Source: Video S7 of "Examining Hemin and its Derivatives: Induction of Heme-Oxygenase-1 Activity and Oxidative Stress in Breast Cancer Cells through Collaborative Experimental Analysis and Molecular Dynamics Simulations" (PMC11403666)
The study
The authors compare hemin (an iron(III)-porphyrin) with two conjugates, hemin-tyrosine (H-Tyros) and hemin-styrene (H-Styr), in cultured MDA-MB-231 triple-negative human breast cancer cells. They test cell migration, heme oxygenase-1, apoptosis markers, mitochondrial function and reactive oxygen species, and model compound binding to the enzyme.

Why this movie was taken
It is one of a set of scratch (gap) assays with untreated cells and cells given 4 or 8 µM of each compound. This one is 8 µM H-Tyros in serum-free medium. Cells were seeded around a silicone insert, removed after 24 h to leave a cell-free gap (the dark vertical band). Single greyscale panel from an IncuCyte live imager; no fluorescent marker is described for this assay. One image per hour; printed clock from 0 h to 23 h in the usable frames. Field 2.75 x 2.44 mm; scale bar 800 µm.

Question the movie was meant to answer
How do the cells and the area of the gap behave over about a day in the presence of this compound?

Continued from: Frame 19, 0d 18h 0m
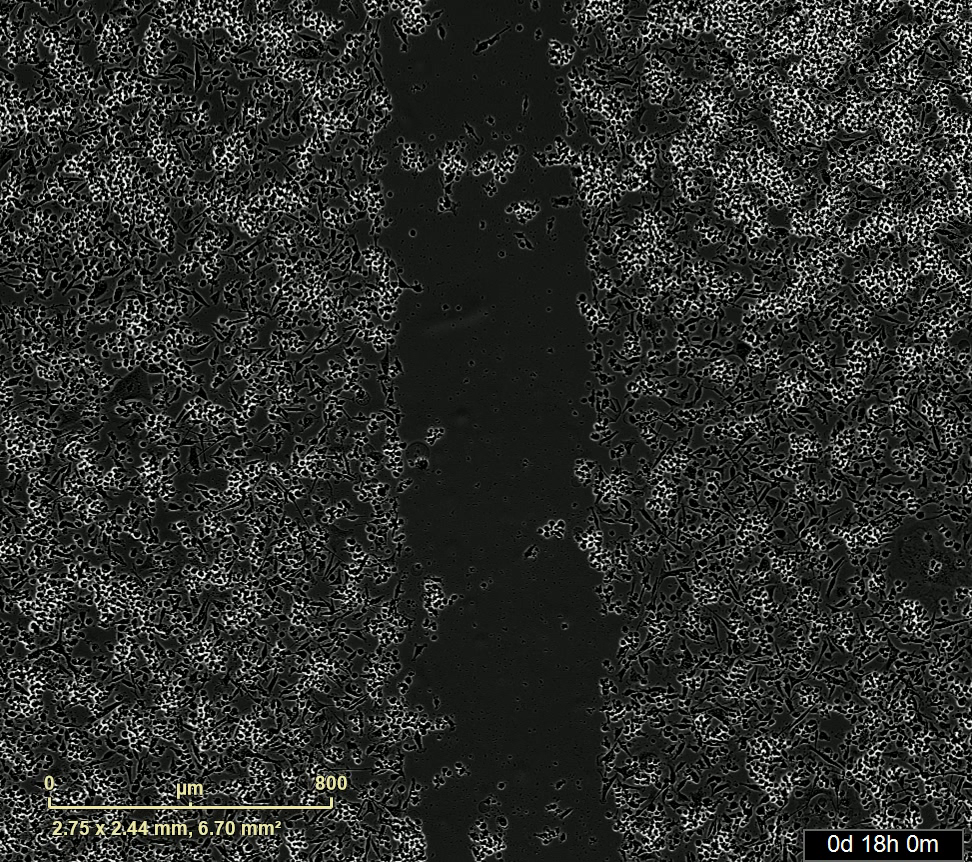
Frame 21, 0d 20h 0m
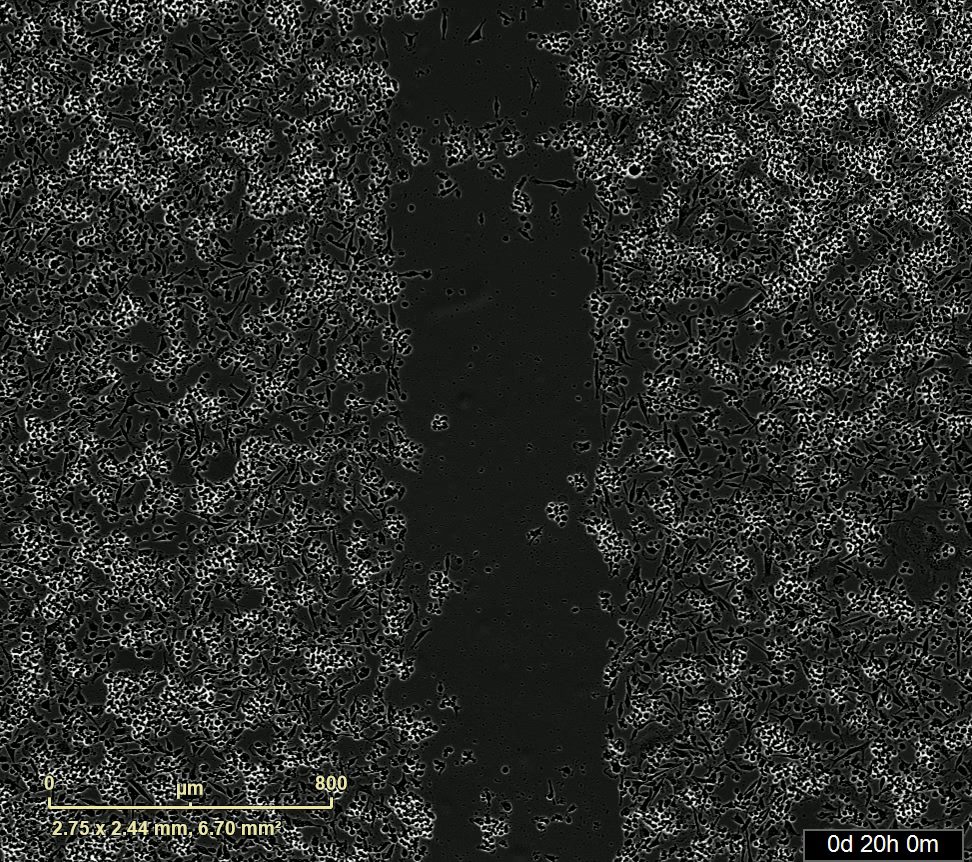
A few MDA-MB-231 cells now reach further into the gap than before, though the populations have not advanced. On the upper left edge, the cell that has pointed inward for several hours lengthens until its tip is about 90 µm beyond the margin, its rear still touching the clump; the rounded front may be a second cell in tandem. Near the upper right edge, a compact cell stretches by 19 h to contact a neighbouring gap cluster and is a spindle about 130 µm long by 20 h. Both are probably polarising actin and anchoring a leading protrusion, so 8 µM H-Tyros does not abolish this ability. About eight single cells, many of them spindles, are now scattered through the top of the gap, where one was spread at 10 h.

The gap still measures about 510 µm at mid-height. Spindles line the middle part of the right edge again by 19 h, parallel to it. At the mid-left edge, a dark granular cell lying against a thin, balloon-like outline some 70 µm across drifts clear and is gone by 20 h. It was probably a dying cell that detached, although a bubble could give the same outline.

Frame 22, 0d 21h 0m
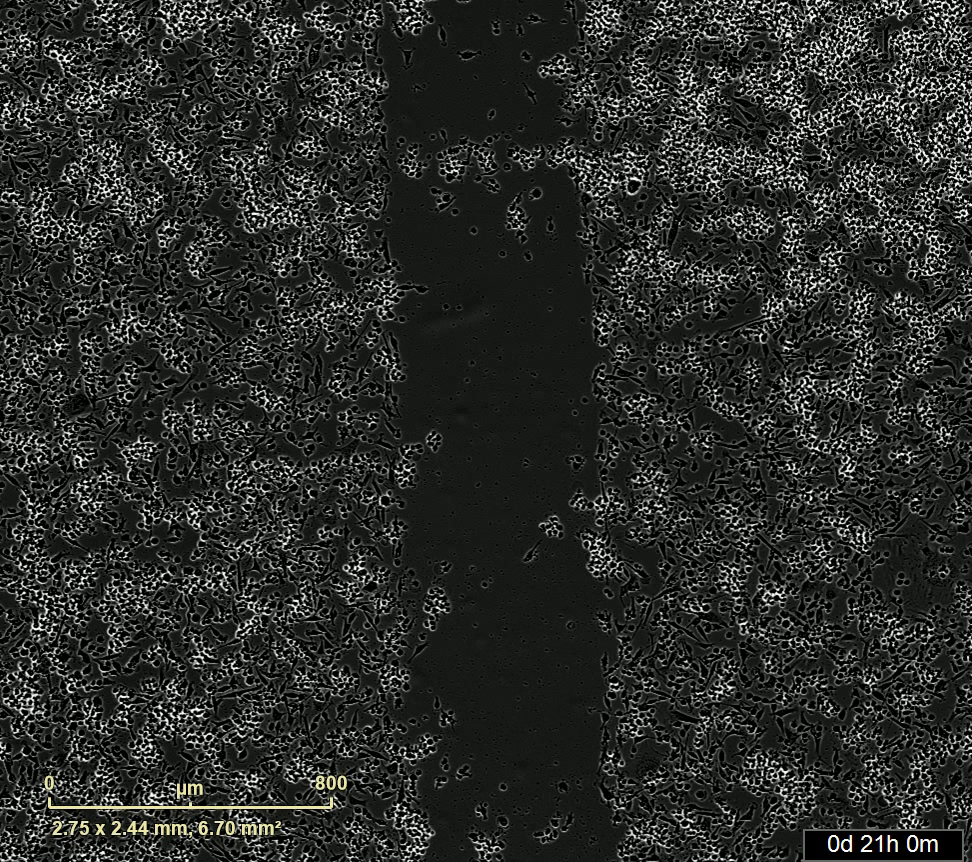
The two inward-pointing MDA-MB-231 cells now part ways, and the gap stays just over 500 µm wide at mid-height. After allowing for a downward field shift, the upper-left cell keeps its full reach, its tip still about 90 µm beyond the margin, so this protrusion has now held for several hours without drawing the population after it. Near the right edge, the stretched cell is gone; a compact cell now sits near the end that had reached toward the neighbouring cluster. It may have released its rear and contracted forward, or simply rounded up. Several spindles at the top of the gap also shorten, but most stay attached, and the topmost long-lived cell is by now about 150 µm from where it stood at 12 h, a net crawl of roughly 17 µm per hour. A star-shaped cell in the lower gap draws out into a spindle.

Along the mid-right edge, long parallel spindles give way to compact cells. Behind it, the round clumps regroup and their clearing enlarges, with a long thin cell lying across it. Adhesion therefore varies from cell to cell: some let go within an hour or two, while others hold and crawl.

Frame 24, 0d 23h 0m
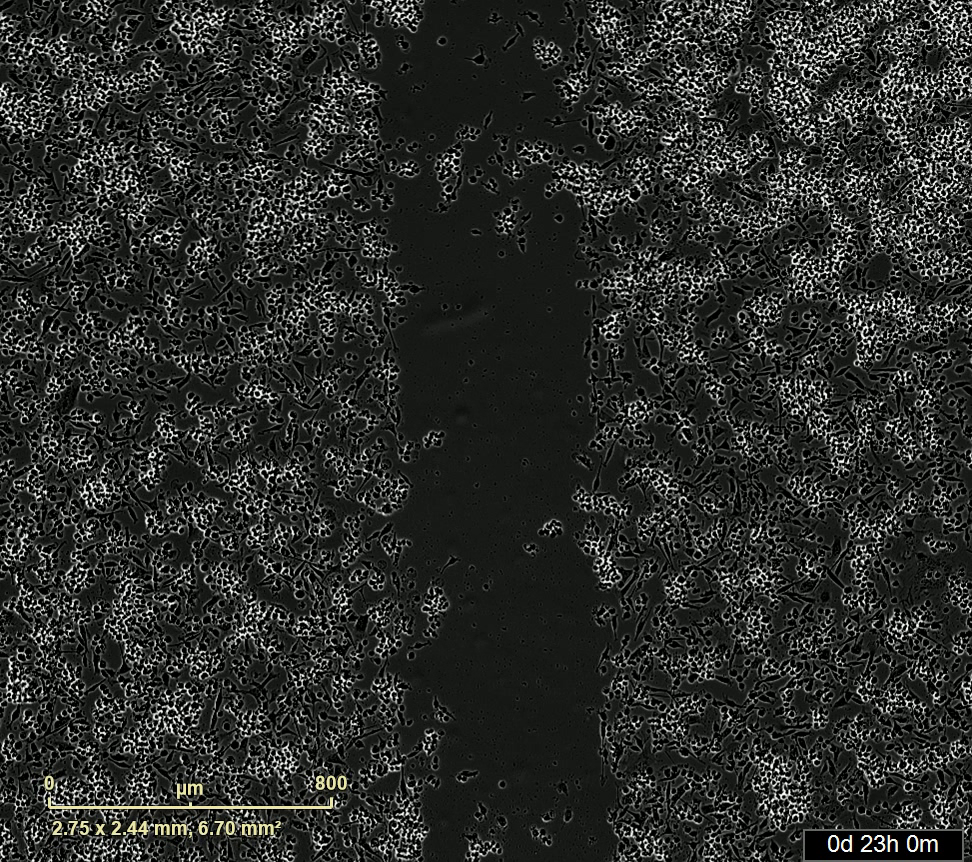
By the last frame, the MDA-MB-231 cells are still changing shape and regrouping, yet the gap has not closed: it remains about 510 µm wide at mid-height, some 40 µm less than at the start. The spindle in the lower gap first points toward the neighbouring cluster, then is compact by 23 h, probably because its adhesions let go. Across from it, near the left margin, a cell puts out a thin process into the gap, while cells at the top are again stellate or spindle-shaped. The inward-pointing cell on the upper left edge is still extended at 22 h and only slightly drawn back at 23 h. The upper row breaks into smaller clusters and single cells, some elongated, while a tongue of round cells bulges from the right margin beside it.

Along the right edge, long parallel spindles reappear at 22 h, then largely give way to short, branched cells. Behind it, round clumps and spindles fill much of the earlier clearing.

Over 23 h, motility and shape control persist, and a few individuals enter the gap, but the populations do not follow. The untreated gap stays open as well, after narrowing by about 80–95 µm, so H-Tyros may slow the margins but is not needed to keep a gap open here.

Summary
MDA-MB-231 cells close a gap by polarising actin, gripping the substrate at the front and releasing it at the rear. With serum withdrawn, migration should matter more than division. At 0 h, most cells in this culture were round and clumped. By 3–9 h, spindles were more conspicuous, either because cells spread or because loose round cells shifted off attached ones. The sparse lower right margin filled in by about 75 µm and straightened by 9 h, and the mid-height gap narrowed from about 555 to 515 µm by 11 h. After that it barely changed.

Behind the margins, activity continued: clumps merged and parted, clearings opened and refilled, and spindles along the edges appeared and shortened. In the gap, adhesion varied from cell to cell. One spindle seen at 8 h was gone by 11 h, and one that left the right margin at 12–14 h had withdrawn by 15 h. But a cell near the top, elongated at 6 h and round at 7 h, spread again by 10 h, stayed spread to 23 h and crawled about 150 µm between 12 and 21 h. A cell at the upper left margin pointed inward from 16 h to the end. A few individuals could therefore hold and crawl; the populations did not follow.

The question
The descriptive question is answered clearly: in 8 µM H-Tyros, the gap stays open for 23 h. Comparing 0, 9 and 23 h shows slight early narrowing, about 40 µm at mid-height and up to 100 µm at the lower right margin. Clock-times 15, 18 and 23 h show continuing shape change, so the population is not immobile.

The untreated movie of the same series also stays open. Its gap narrows by about 80–95 µm, mostly in the first 15 h, from a narrower start of roughly 370–400 µm. Its cells also start round, line the margins as parallel spindles and gather into clumps. Failure to close is thus not caused by H-Tyros alone; serum withdrawal, crowding or the surface must account for much of it. The smaller mid-height narrowing here fits a modest slowing, but with one field each, different starting gaps and loose cells only in this one, it does not show it. The treatment is also inferred from file order. Survival is unresolved, because round cells may be loose, stressed or dying. Replicate gap areas, single-cell tracks and a viability stain would be needed.

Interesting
First, the margins become straighter by 9 h and spindles repeatedly line them, parallel to the gap. The untreated cells do the same: their right margin moves by about 10 µm or less in 23 h, and the left one advances to a straight line by 15–18 h and stops. The cells may be refilling a damaged edge up to a surface boundary left by the insert. I am fairly sure of the pattern, less of the cause. Coating the dish evenly with fibronectin after insert removal, or using a scratch instead, would test this.

Second, round cells, fairly evenly packed at first in many areas, gather into clumps separated by clearings with spindles, mostly within the first 3–6 h. The untreated dish shows it at least as strongly, so it is a property of this culture. It suggests a loose, self-sticking layer above an attached one; the two layers are a guess. Gentle washing, confocal stacks and live/dead staining would separate loose, attached and dying cells.

Third, a very large, flat cell, some 200–300 µm across with a grainy centre, persists near the far right edge from 9 h, with small round cells lying on it. It could be a polyploid giant cancer cell, a type induced by a chemical stress in this cell line (PMC11354328). Similar large grainy cells lie in the untreated dish, so H-Tyros need not have produced it. I have low confidence from contrast alone; DNA staining and lineage tracking would test it.

